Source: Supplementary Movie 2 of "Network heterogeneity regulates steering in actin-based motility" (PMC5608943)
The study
The authors print micropatterns on passivated glass, coat them with the nucleation-promoting factor GST-pWA, which activates the Arp2/3 complex, add purified proteins, and film actin assembly. They test how the layout of the nucleation area affects network growth, using imaging and a mathematical model. No cells are present.

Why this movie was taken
It is part of the first comparison of nucleation geometries, here without capping protein ("no CP" in the frames), a protein that blocks growth at filament barbed ends. Left panel: a GST-pWA dot, 1 × 1 µm. Right panel: a GST-pWA bar, 3 × 15 µm. Magenta arrows and labels mark the nucleation sites. The grey signal is Alexa-568-labelled actin. The stated mix is 1 µM actin monomers, 3 µM profilin and 80 nM Arp2/3 complex. No clock or scale bar is printed; the frame interval, and whether both panels share the same scale and timing, are not stated.

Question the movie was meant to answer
Without capping protein, how does actin assemble over time from a dot and from a bar, and does the shape of the nucleation area affect its growth rate?

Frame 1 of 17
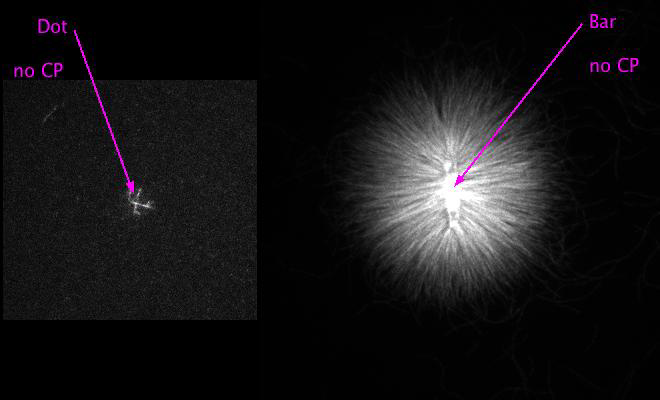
The system is a cell-free version of the actin machinery that pushes cell edges forward. Surface-bound pWA brings actin monomers to the Arp2/3 complex and activates it. From earlier work, activated Arp2/3 must bind the side of an existing filament, where it starts a daughter branch at about 70°, so each new filament offers more sites for branching and assembly is autocatalytic. Profilin suppresses spontaneous nucleation while letting profilin-actin add to barbed ends. With no capping protein to stop those ends, filaments should keep elongating well beyond the patch where they were born. The test is whether a dot and a bar, differing in both area and shape, build actin at different rates.

The dot is at an early stage, with only a few short filaments crossing or branching at the site, probably the first primers and daughters. The bar already carries a mature aster: its dense core marks the nucleation zone, and long, nearly straight filaments radiate from it, presumably with barbed ends outward, thinning toward the periphery. Sparse curved filaments beyond it probably nucleated in solution or detached. This contrast is not yet a rate difference, because the panels may not share start time, scale or display range.

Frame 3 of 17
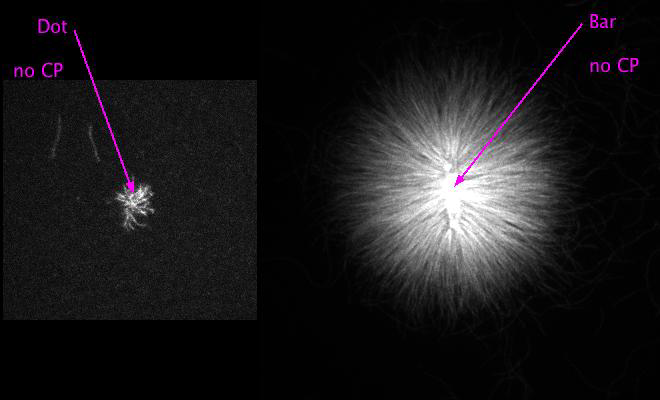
The dot has passed from priming into branching. Its few crossed filaments have become a bush with many short tips in almost every direction, and its filament number has grown more conspicuously than its reach. That fits the autocatalysis expected of Arp2/3, where each daughter offers new sides to branch from while it lies near the pWA. The loose filaments near the dot stay unbranched as they shift position between frames, which supports branching being confined to the patch; they probably nucleated in solution.

The bar's aster is still expanding: its edge moves outward on all sides and the halo thickens with radial filaments. Most likely uncapped barbed ends are elongating with profilin-actin while the core feeds in new filaments, though outward pushing of the whole network could add to this. The aster is nearly round despite the elongated bar, probably because filament length now dominates over pattern shape. The bar shows no sign yet of monomer shortage.

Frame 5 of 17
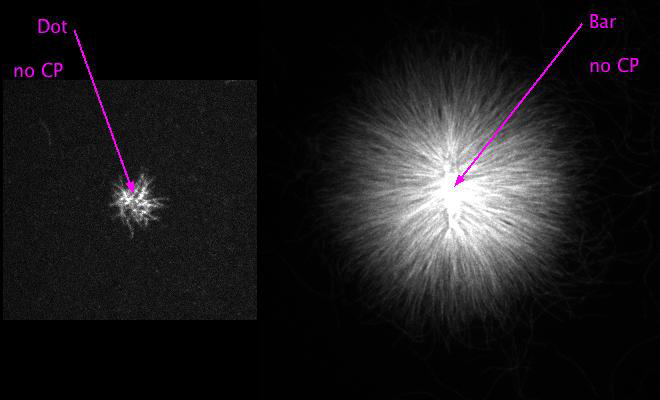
Both networks keep growing by elongating at their edges, and the dot is starting to change from a compact bush into a small aster. Its tips reach farther on most sides and more of them point outward, as expected if uncapped barbed ends outgrow the zone where branching occurs. The branch arrangement differs from frame to frame, so the young network is probably tethered at the patch while its flexible arms swing in solution. The loose filaments nearby shift or leave view, more likely by drifting from the surface than by depolymerizing.

The bar's aster advances all round with no sign of stalling, and it also thickens inside: the saturated zone spreads beyond the narrow bar, losing its elongated shape, and the filaments around it brighten. Polymer is therefore still being added close to the pattern, as expected if the core keeps branching, although individual branches cannot be seen there. If scale and timing match, the two edges advance by roughly similar distances, which would suggest that pattern geometry mainly sets how many filaments grow, rather than how fast each one elongates.

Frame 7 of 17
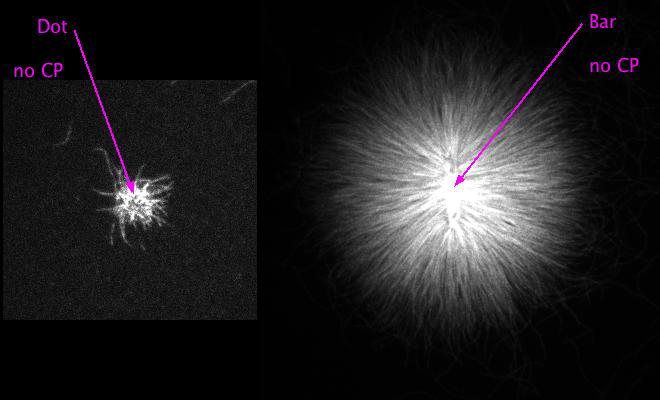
The dot's network is separating into a branching core and an elongating fringe. The core over the patch has become denser and brighter, so branching there is probably continuing, while individual arms now extend well beyond it as smooth, curved filaments with no obvious side branches. That is what uncapped barbed ends should do after leaving the pWA: keep adding actin without making daughters. The longest arm, which bends away from the core, may instead be a solution filament that landed against it, because a similar long filament appeared there abruptly. Another full-length filament came and went below the dot, supporting drift to and from the surface over local growth and depolymerization.

The bar's aster advances on every side by nearly as much as in the previous interval. Its unsaturated inner zone brightens slightly overall, with the gain increasing toward the rim. New polymer is therefore most evident among the outer filaments, where elongation dominates, but it is still accumulating inside, consistent with continued filament supply from the core. Nothing yet shows faster elongation from the bar.

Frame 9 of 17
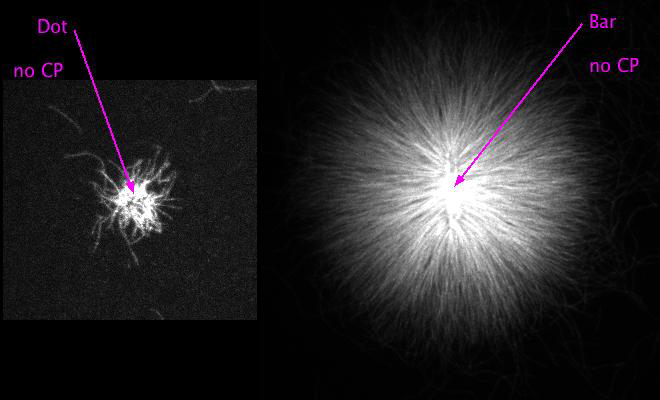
The dot is still in its autocatalytic phase, adding filaments and lengthening them together. Its core has become denser and broader, and its fringe now holds more and longer arms, as expected if Arp2/3 keeps making daughters at the patch while uncapped barbed ends carry earlier ones outward. Some arms now look forked, perhaps because branches made at the patch have moved out with the network, though overlapping filaments would look the same. The long curved arm vanished and then reappeared longer, so it either swings in and out of view or is a different filament; its apparent lengthening is not a clean measure of elongation.

The bar's aster again advances around its whole rim, by about as much as in the previous interval, so monomer is probably not yet limiting. Its interior continues to gain signal, most strongly among the outer filaments and weakly near the saturated core, which fits filaments still being supplied from the pattern and lengthening outward. Both fringes keep extending by similar amounts, with no clear sign that the bar's filaments elongate faster.

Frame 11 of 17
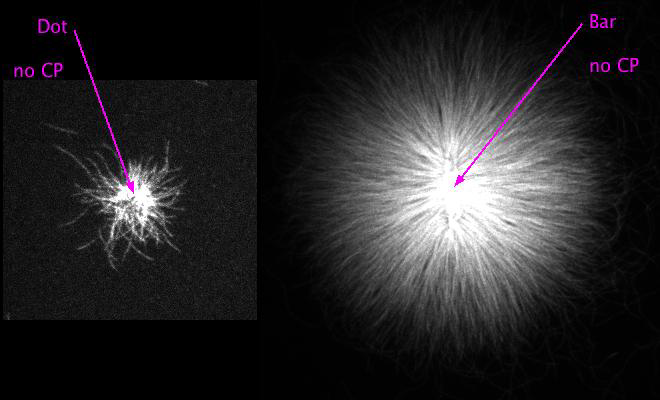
The dot's bush is organizing into a true radial aster, a sparse counterpart of the one on the bar. More arms now splay outward on nearly every side and several reach farther, while the bright core has become fuller. Branching at the patch is therefore probably still supplying filaments, whose uncapped barbed ends then elongate away from it. The radial order probably comes from crowding: filaments growing inward meet dense network, whereas those pointing outward have free space. The long arm on the upper left stays joined to the network through this interval while changing its bend, which favours a tethered, flexible arm over the landed solution filament suggested earlier.

The bar's aster advances evenly around its whole rim, at an unchanged pace, and its interior keeps brightening, so monomer does not yet appear exhausted. Its larger population adds far more polymer in total, but comparable edge advance, if scale and timing match, still points to filament number rather than faster elongation per filament.

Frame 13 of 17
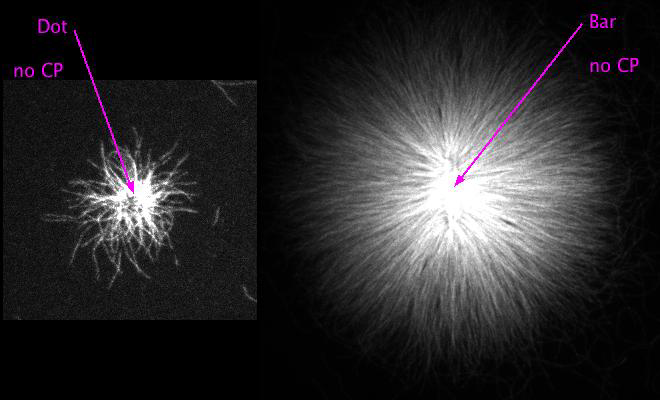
The dot is closing the gaps in its aster: newer filaments are catching up with the early long arms, so its reach is becoming more even on most sides. More arms now extend upward and to the right, where the network had been short, and the lower fringe is denser. This fits continued branching at the patch and continued elongation of uncapped barbed ends, though arms swinging into the imaged layer could add to the apparent gain. The long upper-left arm appears shorter and then is no longer distinguishable, so my earlier case for a tethered arm is weaker; it may have swung away or detached. Loose filaments appear at the field edges and beside the dot without seeding bushes there, again consistent with branching needing surface pWA.

The bar's aster keeps advancing nearly equally in all directions, only a little less at the top, and almost as fast as before. The isotropic advance is what independently elongating, outward-pointing filaments should produce, with no imprint of the bar's long axis. Monomer therefore still seems available, and the bar's fringe shows no speed advantage over the dot's.

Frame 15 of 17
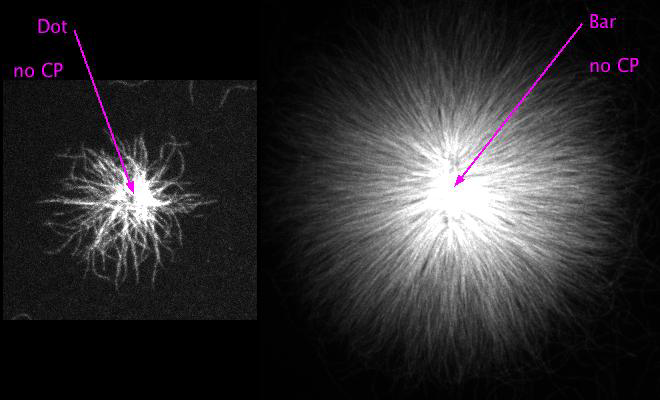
The dot's aster keeps growing mainly by elongating and filling its fringe, and its arms are now long enough to bend noticeably. Many more arms extend to the left and lower left, and a few reach farther right, while the top and bottom edges gain little. The evening-out of reach that I described last time has therefore not continued. Several upper arms end in hooks or curls, probably from thermal bending, which grows with filament length, so tip-to-core distance underestimates their polymer.

The bar's densely packed filaments stay much straighter, but those at its sparse outer margin also curve and cross. Filament spacing therefore probably matters: close neighbours sterically confine one another, which supports crowding as the source of radial order, although some marginal filaments may have come from solution. The bar's rim advances on all sides at nearly its earlier pace, most toward the right, so monomer probably still supports elongation. The fuller dot fringe suggests filament supply from the patch continues, but its saturated core cannot show branching directly. Neither aster shows a clear advantage in elongation per filament.

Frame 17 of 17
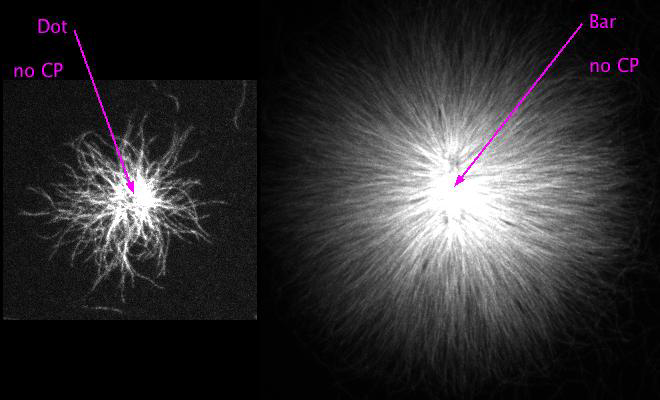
The dot's network ends the movie still growing: its uncapped filaments gain reach on nearly every side, most clearly at the top and left, with smaller gains to the right and below. The top and bottom edges that lagged last time have moved out, so that unevenness was probably transient bending rather than a local limit on growth. Several hooked upper arms have been replaced by straighter, longer-reaching ones, as expected of flexible filaments fluctuating in solution; some of the gain may therefore be straightening. Below the core, several arms converge into a bright stem that splays into separate tips, perhaps branches carried outward or simply overlapping filaments.

The bar's aster still advances on all sides, but this is its smallest step so far. Falling monomer could slow it, yet the whole aster also dims slightly in the last frame, which would pull its apparent edge inward, so depletion is not shown. Over the movie the bar's radius grows by about 60%, and its rim moves outward by almost the same distance as the dot's arms. Without capping protein, both geometries therefore build radial asters that never visibly stall. The bar holds far more filaments, but its edge shows no speed advantage, provided scale and timing match. Area differs along with shape, so shape alone is not isolated.

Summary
Surface-bound pWA activates Arp2/3, which from earlier work branches daughters off existing filaments, so assembly is autocatalytic but confined to the patch. Uncapped barbed ends then elongate away from it, probably fed by profilin-actin. Only frame numbers can be given, because the interval is not stated.

The dot held a few crossed filaments in frame 1 and a compact bush by frame 5. By frame 9 it had a dense core with long arms, mostly without obvious side branches. By frame 13 it was a sparse radial aster, which was larger and fuller, with flexible, bent arms, in frame 17.

The bar already carried a mature aster in frame 1. Its rim advanced on all sides at a nearly steady pace, easing only slightly, with its smallest step in frames 15 to 17, when slight dimming may exaggerate the slowing. Monomer therefore probably stayed available. Its interior also brightened, and its saturated core spread from an elongated shape (frame 1) to a round one (frames 5 to 17), so polymer kept accumulating near the pattern. Its outline stayed nearly round despite the elongated pattern. Individual branching events and barbed ends were not resolved, and saturated cores hide later branching.

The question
The movie answers this partly. Without capping protein, both patterns build radial asters that keep expanding to frame 17. The dot shows the priming-to-aster sequence (frames 1, 5, 9, 13); the bar shows only later growth. The bar holds far more polymer, but between frames 1 and 17 its rim advances about as far as the dot's arms, only about 6% less on the displayed scale. That advance is roughly one bar length, or 15 µm if the bright core in frame 1 traces the bar. If scale and timing match, geometry therefore has no clear effect on edge growth rate and mainly sets filament number. Clustered WASP-family proteins can speed elongation of nearby uncapped filaments (PMC5753033); barbed ends that have grown beyond the patch should escape that local effect, which may explain the similar speeds. Unstated calibration, different starting stages, bending arms and a single example of each prevent a firm conclusion. Area also differs, so shape alone is not isolated.

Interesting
First, the dot's filaments bend while the bar's densely packed ones stay straight, and filaments at the bar's sparse outer margin bend too (frames 13 to 17). Neighbours may confine them sterically, or side-by-side alignment may stiffen them. The difference is clear, the cause uncertain. Varying pWA density at fixed pattern size, while measuring curvature and filament spacing, would test it.

Second, the dot starts with few filaments while the bar is mature (frame 1). If the clocks match, a larger patch may capture primer filaments sooner. Confidence is low, because the clips may start at different times. Filming many dots and bars in one chamber from mixing, with and without preformed primers, would test this.

Third, the dot's arms finally reach farther to the left of the bright core than to the right (frame 17). Early primers may bias later branching, or flow may sweep flexible arms. The asymmetry is fairly clear, its cause a guess. Comparing many dots would separate them: flow predicts a shared direction, primer history random ones.

